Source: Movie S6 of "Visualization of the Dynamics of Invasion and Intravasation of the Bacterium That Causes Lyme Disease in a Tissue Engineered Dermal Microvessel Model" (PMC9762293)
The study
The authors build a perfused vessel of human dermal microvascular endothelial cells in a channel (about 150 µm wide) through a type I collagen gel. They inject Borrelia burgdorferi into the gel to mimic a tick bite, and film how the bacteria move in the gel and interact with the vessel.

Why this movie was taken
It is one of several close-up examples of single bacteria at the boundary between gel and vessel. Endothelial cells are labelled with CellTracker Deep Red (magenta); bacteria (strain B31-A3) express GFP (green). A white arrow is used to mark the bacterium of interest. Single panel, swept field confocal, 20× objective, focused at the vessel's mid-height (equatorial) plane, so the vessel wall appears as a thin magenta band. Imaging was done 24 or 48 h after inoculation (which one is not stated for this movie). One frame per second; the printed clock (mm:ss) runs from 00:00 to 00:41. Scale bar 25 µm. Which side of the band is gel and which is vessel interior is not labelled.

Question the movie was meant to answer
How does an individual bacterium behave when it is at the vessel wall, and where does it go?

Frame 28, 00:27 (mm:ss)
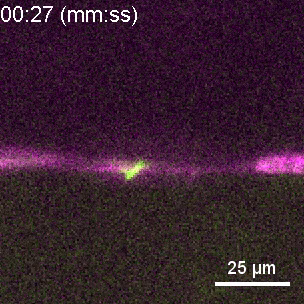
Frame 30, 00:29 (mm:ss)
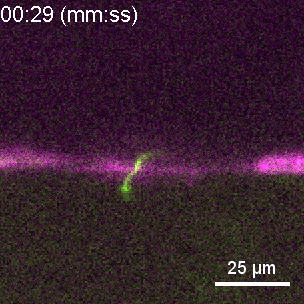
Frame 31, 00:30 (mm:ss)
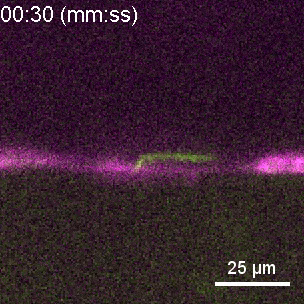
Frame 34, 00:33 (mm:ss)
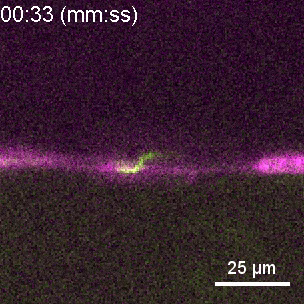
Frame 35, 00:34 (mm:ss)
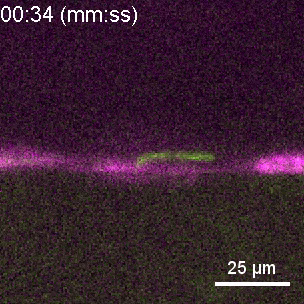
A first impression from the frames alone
Deepest backward excursion into the gel comes one second before the body emerges on the luminal face. Frames: after about 16 s of strokes confined to the labelled layer, the body collapses to a short oblique segment (00:27). Its other arm then rears out of the band (00:28), and the opposite end pushes about 7 µm to the gel side (00:29). One second later nearly the whole body lies on the luminal face, and no GFP remains in the gel. No other stroke reaches the gel this deeply. Inference: the bacterium may have been stuck in a dead-end pocket beneath or between cell margins. Backing out could have freed its leading end to re-aim at a luminal opening, so reversal would act as a search step in crossing and not just as failed progress. It could also be coincidence, or a body swinging through the focal plane.

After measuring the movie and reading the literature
Lyme bacterium straddles vessel wall before slipping inside
In one filmed event, a Lyme bacterium that had rocked for about 15 seconds at one spot in a lab-made vessel wall swung upright so that its back end was briefly deep in the gel while its front was already at the height of the vessel interior, and a second later it lay almost wholly on the inner side.

The question was whether a Lyme spirochete frees itself by backing into the gel just before it breaks into the vessel. That claim is untested here: it needs many crossings imaged faster or in 3D. The only other movie where the timing can be scored, S5, does not show it strictly (0 of 1): its deepest gel position came 15 s before emergence, although its second-deepest came two frames before.

In this one event the excursion is real. The gel-side end reaches 10.8 um from the wall midline at 00:29, against 3.7 +/- 0.8 um (maximum 5.6) in the 18 frames before, with 43% of the fluorescence below the wall. The wall does not drift and the lower shaft is sharp, though its very tip is blurred. A second later nothing remains in the gel.

But in the same frame the upper arm is already at the luminal height it keeps afterwards. The body straddles the wall; it does not first retreat and then emerge. The caution is that this height rests on about 3 um of arm, and that a blurred earlier frame shows a similar height. The 'collapse' at 00:27 is mostly tilt out of plane, since about 92% of the fluorescence stays while the body looks shorter.

The body crosses the wall midline region at the same place, within 2 um, in 27 of 31 frames. That holds near the midline but not 1.5 um above it, and for much of the time the body touched a second point too. The wall dye shows no gap at the crossing, so I cannot confirm a junction there, although the authors say all crossings occurred at junctions. After emerging, the bacterium drew back to wall level once (00:33).

Straddling is common: it is seen in 4 of 4 labelled-wall movies, this one included. S3 shows no back-out in the frames viewed. S4 enters, retreats and re-enters. S7 cannot be scored.

I favour upright threading at one position, with the excursion as the trailing body (0.55). Back-out and re-aim remains possible (0.25), because whole strokes fit between frames; coincidence is next (0.15).

The source paper already reports back-and-forth motion in 14 of 19 crossings as trial and error, and its stills of this event skip 27-29 s. Leptospira at a gel border is a close precedent. What is left as new is posture and timing in a single event.

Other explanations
1) Reader's account, backing out frees a trapped end which re-aims. FOR: the arm changes from about -1.1 to -4.4 um over frames 27-30 at one position; S5's second-deepest gel position (16.3 um) comes 2 frames before emergence; S4 retreats fully at frame 73, one second before re-entering. AGAINST: S5's deepest (17.4 um) came 15 s early; S4 had already entered twice before that retreat; S3 shows no back-out in the frames viewed; frame 34 shows retreat after entry. Rank tests: main p = 0.05-0.16, S5 p = 0.19-0.27. Pooled p = 0.01-0.04, but post hoc, with the chosen event included and frame correlation ignored. Probability 0.25.
2) Coincidence, random strokes of which one goes through. FOR: S5's 15-s gap and repeated failed strokes; it fits the paper's trial and error. AGAINST: the frame-30 depth is an outlier among 19 frames. Probability 0.15.
3) Focal or tilt artefact with no gel entry. FOR: frames 5-11 project 5.6-7.2 um 'luminally' while blurred, before any clear crossing, and depth of field is about 4.3 um (Fig 1 caption). AGAINST: in frame 30 the lower shaft is sharp, with 43% of GFP outside the band. Probability 0.05.

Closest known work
Nearest: PMC9762293 (source; passages and figures opened). Same event and same idea, back-and-forth as trial and error; left over are only the timing and posture in the frames it skips.
PMC7434897 (passages opened): Leptospira reverses more when one end is in agar and penetrates after several back-and-forth movements, proposed as trial and error. Same idea; different genus, no endothelium.
PMC2408724 (passages opened): Borrelia leaves mouse vessels end-first with reciprocal motion, mostly at junctions. Same partial threading; opposite direction, minutes not seconds.
PMC12546650 (passages opened): fixed-tissue EM; Borrelia aligns along lymphatic endothelium, then turns more perpendicular during transcellular entry. Same posture change; no dynamics.
PMC8648790 (passages opened): run-reverse polymer model; reversing is often the only way out of narrow pores. Principle only.
PMC11792520 (abstract only): transcellular route in monolayers.

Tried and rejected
Wall drift, repeated frames, blur and GFP loss do not explain frame 30. Deep stroke as predictor: not supported in S5 alone; pooled test given no weight. Fixed crossing point re-tested at six levels: holds at 0 to -1 um, fails at -1.5 and -2 um. A gap in wall dye at the crossing: not found, though out-of-focus label may hide one. End-on shortening as a cue for emergence: S7 shortens at 01:28-01:29 just before emergence, but also at 00:25 and 01:01-01:04 without it. S4 scoring by fixed boxes was checked by eye. Searches found general precedents only.

